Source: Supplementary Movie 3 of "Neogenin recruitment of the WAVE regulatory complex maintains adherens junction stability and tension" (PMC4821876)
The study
The authors grow flat sheets of Caco-2 cells, a human colorectal tumour line used as a model epithelium, reduce chosen proteins with siRNA, and test what the receptor Neogenin does at adherens junctions, the E-cadherin-based contacts between neighbouring cells.

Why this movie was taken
It is the control for a laser nanoscissors experiment, a way to probe mechanical tension along a junction. The cells received a non-targeting control siRNA and E-cadherin tagged with GFP (green), which marks the cell-cell junctions. A two-photon laser (760 nm) is aimed at a small fixed region of one junction; the dashed white box probably marks that region. The methods describe confocal imaging at 1.6 s per frame, with the first two frames used to measure stable GFP signal. The file has one panel and 10 frames; the first is labelled 0 s. No scale bar is visible in the frames supplied. A companion movie shows cells given Neogenin siRNA.

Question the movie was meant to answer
In control cells, what happens to the targeted junction and to the vertices at its ends after the laser is applied, and how quickly?

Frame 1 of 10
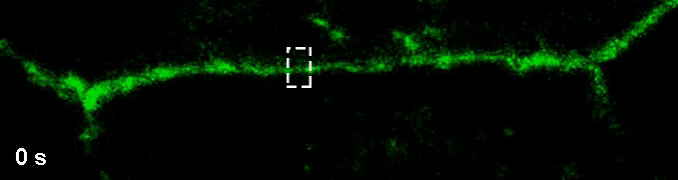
Two Caco-2 cells adhere along one long contact, where E-cadherin molecules from each membrane bind one another and, inside each cell, connect through catenins to cortical actin. In epithelia, myosin II pulls on this actin, so a junction behaves like a loaded cable held at its ends by neighbouring junctions that pull the other way. At rest these forces balance and hide the tension. Cutting the cable should reveal it: if the junction is under tension, its vertices will spring apart, and the initial recoil speed reflects tension relative to the drag of the surroundings. This control sets the baseline for judging whether Neogenin is needed for that tension.

Here the junction is still intact. E-cadherin-GFP runs without a clear break from one three-cell vertex to the other and through the target region, though it is thinner and patchier around there, probably from uneven cadherin clustering. E-cadherin is concentrated at one vertex, where the three junctions meet in a clear Y; at the other, one of the neighbouring junctions is only faintly labelled. The contact is nearly straight with a gentle bow, which fits a line under tension but does not prove it. Scattered puncta off the junction are probably E-cadherin in vesicles or on membrane outside the main contact.

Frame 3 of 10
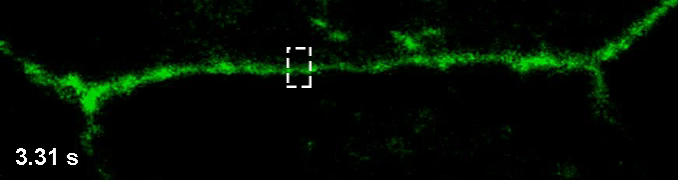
The junction is still in mechanical balance: over these 3.3 s the two vertices hold their positions within flicker, and E-cadherin-GFP still runs unbroken through the target region. Its brighter clusters along the contact also stay in place, as expected if cadherin is held by its partners on the opposite membrane and by cortical actin. The faint junctions below each vertex look slightly more continuous, but a change this small in dim signal could be noise or slight focus drift rather than new cadherin arriving.

This steadiness does not mean tension is absent, because balanced pulls produce no movement. It shows that the vertices drift little by themselves, so a rapid separation later could be attributed to the cut. The methods use the first two frames as baseline, so the laser is probably due about now, but nothing here shows that it has yet severed the contact.

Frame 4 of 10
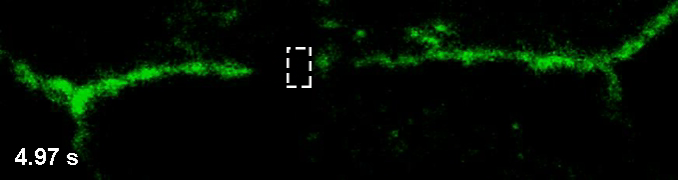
The junction was cut and its stored tension released within this 1.7 s interval. E-cadherin-GFP is gone from the target region and beyond, leaving two stumps. Bleaching could darken the contact but could not move its ends, yet both vertices have sprung outward by similar amounts, lengthening the distance between them by roughly 5%. The neighbouring junctions, previously balanced by this contact, now pull the vertices away.

Cadherin clusters along the stumps shift outward too, apparently somewhat farther than the vertices, so each stump probably also shortens as its stretched actin cortex relaxes. Puncta beside the right-hand stump move with it, suggesting that they are linked to the recoiling cortex. The gap exceeds the vertex displacement, so it likely combines stump retraction with loss of GFP signal to ablation or bleaching.

Such speed fits release of existing tension, probably generated by actomyosin, better than new contraction. One frame gives only an average speed, so the fastest recoil may be missed.

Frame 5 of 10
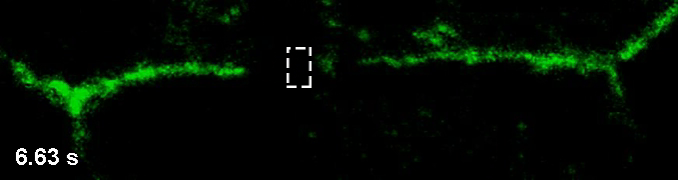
The cut junction is still recoiling, but far more slowly. Both vertices move outward again by similar amounts, adding about 1% to their original separation, compared with about 5% in the previous interval of the same length. A tensed elastic cable in a viscous surrounding slows in this way: the neighbouring junctions pull hardest against the vertices just after the cut, then the imbalance shrinks as they shorten and the surrounding cortex and cytoplasm resist. This sharp drop supports release of stored tension as the source of the first jump. The remaining movement could be the tail of that release, or myosin still pulling.

The cadherin clusters near the free end of the right-hand stump and the puncta beside it move farther than the right vertex, so the cortex closest to the cut is still shortening. E-cadherin-GFP has not refilled the gap, so no repair of the contact is visible yet. Both vertices keep their three-way shape, but at the right-hand one E-cadherin-GFP thins where the bright outer junction joins. That could be local stretching under the changed load or a focus change; the arms still move together.

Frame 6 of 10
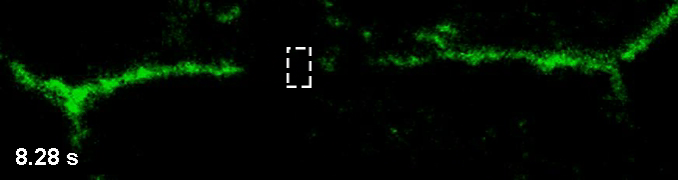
The junction has passed from fast recoil into a slower creep, but it has not settled. Each vertex moves outward again, together adding about 0.7% to their original separation; before the cut the vertices wandered by less than a tenth of that. The drop from about 5% to 1% and now 0.7% fits a fast elastic release followed by slower viscous yielding. The neighbouring junctions evidently still pull harder than the cut side can resist, either because the cortex is still relaxing against drag or because myosin is shortening them; movement alone cannot separate these.

The right-hand stump's clusters and puncta also shift outward, by about as much as the right vertex or slightly more, so this stump may still be slackening. Its free end is dimmer and more broken, and fading or tilting out of focus could thin it too. E-cadherin-GFP has not re-formed a contact across the gap, and both vertices remain joined, the right-hand one by a thin E-cadherin link to its outer junction.

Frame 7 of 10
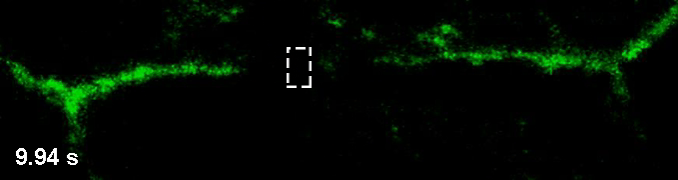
The severed junction keeps creeping apart and does not yet reach a new force balance. Both vertices move outward, the right-hand one slightly more, adding about 0.7-0.8% to the original separation, the same pace as in the previous interval. Opposite movements at the two ends rule out a sideways drift of the whole field. A simple elastic cable settling in a viscous surrounding should slow steadily, so the held pace suggests continuing pull on a cortex that yields, with myosin probably sustaining it, although myosin is not labelled.

Clusters along the right-hand stump shift by a little more than the right vertex, while the puncta beside it respond unevenly: some move outward and others barely shift. The left stump changes length little apart from its tip. The tip of the right stump and a faint E-cadherin-GFP patch between the target region and that stump have both dimmed; since the patch hardly moves, dispersal, bleaching or loss of focus explains its change better than recoil. No contact has re-formed, and both vertices stay joined.

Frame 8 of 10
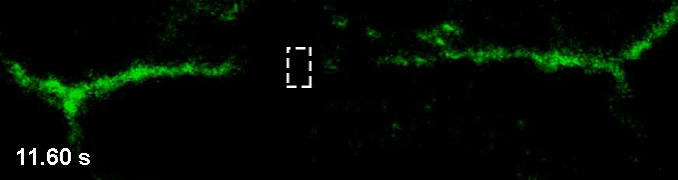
Recoil continues at its slow, almost constant pace. Each vertex moves outward by about 0.3% of the original separation, so together they add roughly 0.6-0.7%, several times the wandering seen before the cut. The neighbouring junctions are therefore still gaining ground against the cut side. After the fast elastic release, this looks more like viscous flow of the cortex under a lasting pull than the last moments of settling.

The isolated E-cadherin-GFP puncta beside the right-hand stump shift toward the right vertex by roughly 0.6-1%, and the faint patch near the gap by about half a percent. Clusters near that stump's free end also move farther than the vertex, so the stump itself shortens while its vertex is carried outward. This points to slackening of cortex or membrane near the free end. Flow of cortical actin away from the wound is another possibility, but actin is not labelled.

E-cadherin-GFP has not bridged the gap, and both vertices stay joined.

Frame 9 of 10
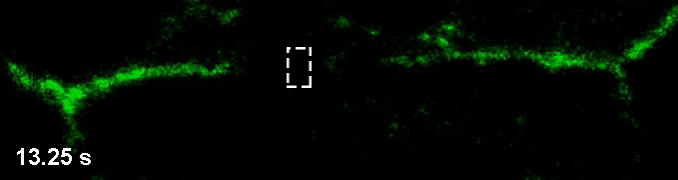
The vertices are still separating about 8-10 s after the cut. The left-hand one moves outward by about 0.3% of the original separation and the right-hand one by about 0.4%, a combined step as large as those just before it. The load released by the cut has therefore not yet been matched. With no sign of slowing since the fast phase ended, the neighbouring junctions probably remain under contractile pull while the cortex around them gives way slowly, though slow passive relaxation without new contraction could look the same over so few seconds.

Near the gap, the puncta beside the right-hand stump and the clusters on that stump shift outward by about the same distance as the right vertex, so in this interval that side is carried along with little further shortening. The faint patch in the gap is dimmer, and weak signal at the free ends is still being lost, probably in part to bleaching, dispersal or loss of focus. The contact has not re-formed, as expected if rebuilding cadherin adhesion takes longer than seconds, and both vertices hold.

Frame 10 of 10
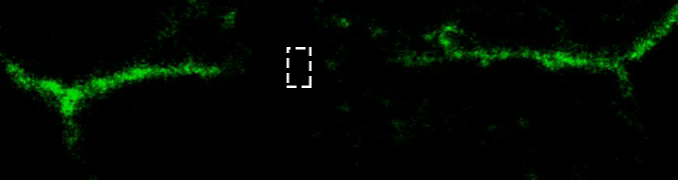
The severed junction ends the movie still creeping apart, without a visible plateau. Both vertices move outward, the left by about 0.2% and the right by about 0.3% of the original separation. This step is at most slightly smaller than the one before, so any approach to a new force balance has barely begun. In other Caco-2 ablation experiments, vertex recoil was followed for tens of seconds [PMC5629210], so the end point may lie beyond this record.

The left stump's tip loses a further stretch of E-cadherin-GFP, leaving a dim residue, while the stump behind it moves little, so bleaching, dispersal or loss of focus probably outweighs retraction there. On the right, clusters near the free end move farther than the vertex, so that stump shortens again. The puncta beside it now form a small hook, perhaps slack membrane folding or vesicles changing position; one frame cannot decide.

Overall, this control junction released just over half of its observed recoil in the first interval, then slowed and crept on steadily, ending about 9-10% longer between vertices. The first jump reports stored tension; the long creep probably mixes viscous yielding with continued myosin pull. No cadherin contact re-formed within roughly 10 s, and both vertices stayed joined. Neogenin's role needs the companion movie and replicate junctions.

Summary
Two Caco-2 cells adhere along a contact whose E-cadherin couples, through catenins, to cortical actin. Myosin probably tenses this cortex, and the neighbouring junctions balance the pull at the vertices. From 0 to 3.3 s that balance held: the junction was continuous and its vertices steady to within 0.1% of their separation. Between 3.3 and 4.97 s the laser severed it. E-cadherin-GFP disappeared from the target and beyond, and both vertices sprang outward, lengthening their separation by about 5%. Another 1% followed by 6.6 s. Both vertices then kept moving apart by about 0.5-0.8% in every interval, or roughly 0.4% per second, ending about 9-10% farther apart than at the start, with no clear plateau. The fast first step is expected when stored tension is released. The steady creep afterwards does not fit a single elastic cable settling quickly to a new balance; slow viscous yielding of the cortex, continued myosin pull, or both could drive it. The stump tips kept losing E-cadherin-GFP until the end (about 15 s), and the right stump also shortened. No contact re-formed. Both vertices stayed joined, although E-cadherin-GFP thinned where one neighbouring junction meets the right-hand vertex.

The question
In this control cell the targeted junction separates into two stumps, and both vertices recoil outward within one frame interval, so the junction was under tension. Frames 1 and 3 give the stable baseline, frame 4 the main recoil, frame 5 its slowing, and frames 6-10 a near-constant creep. Just over half of the observed separation came in the first interval and about two thirds within two; the rest accumulated over the remaining 8 s and was still growing. The mean speed across the first interval was at least 3% of the separation per second, about eight times the later creep. The movie answers clearly what happened, but only partly how fast: the exact laser time and the peak speed fall between frames, the end point lies beyond the record, and without a scale bar no speed in µm/s is possible. In other Caco-2 ablation work, initial recoil velocity is used as the index of tension, with the caveat that viscous drag also affects it [PMC5629210]. One junction cannot represent all controls, or show Neogenin's role.

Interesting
1. The vertices keep separating at an almost steady pace after the first jump. Persistent myosin pull on a yielding cortex could do this, as could slow passive relaxation. Confidence is high for the creep, low for its cause. Longer recording, with and without myosin inhibition applied before the cut, would separate them.

2. The two stumps behave differently. Much of the left stump travels with its vertex while its tip fades, leaving a dim residue; clusters near the right stump's free end move about one and a half times as far as its vertex after the first jump, so that stump truly shortens. Neither buckles obviously. Fading at the tips may reflect cadherin losing partners and dispersing, bleaching or focus loss. Confidence is moderate for the difference, low for the mechanism. A membrane dye, F-actin and z-stacks, with a bleach-only control, would help.

3. Puncta beside the right stump move outward with it throughout, by somewhat more than the vertex and unevenly from one interval to the next, and form a hook by frame 10. They may be cortex-linked vesicles or folded membrane. Confidence is high for the co-movement, low for their identity. Endosomal, membrane and actin markers could distinguish these.

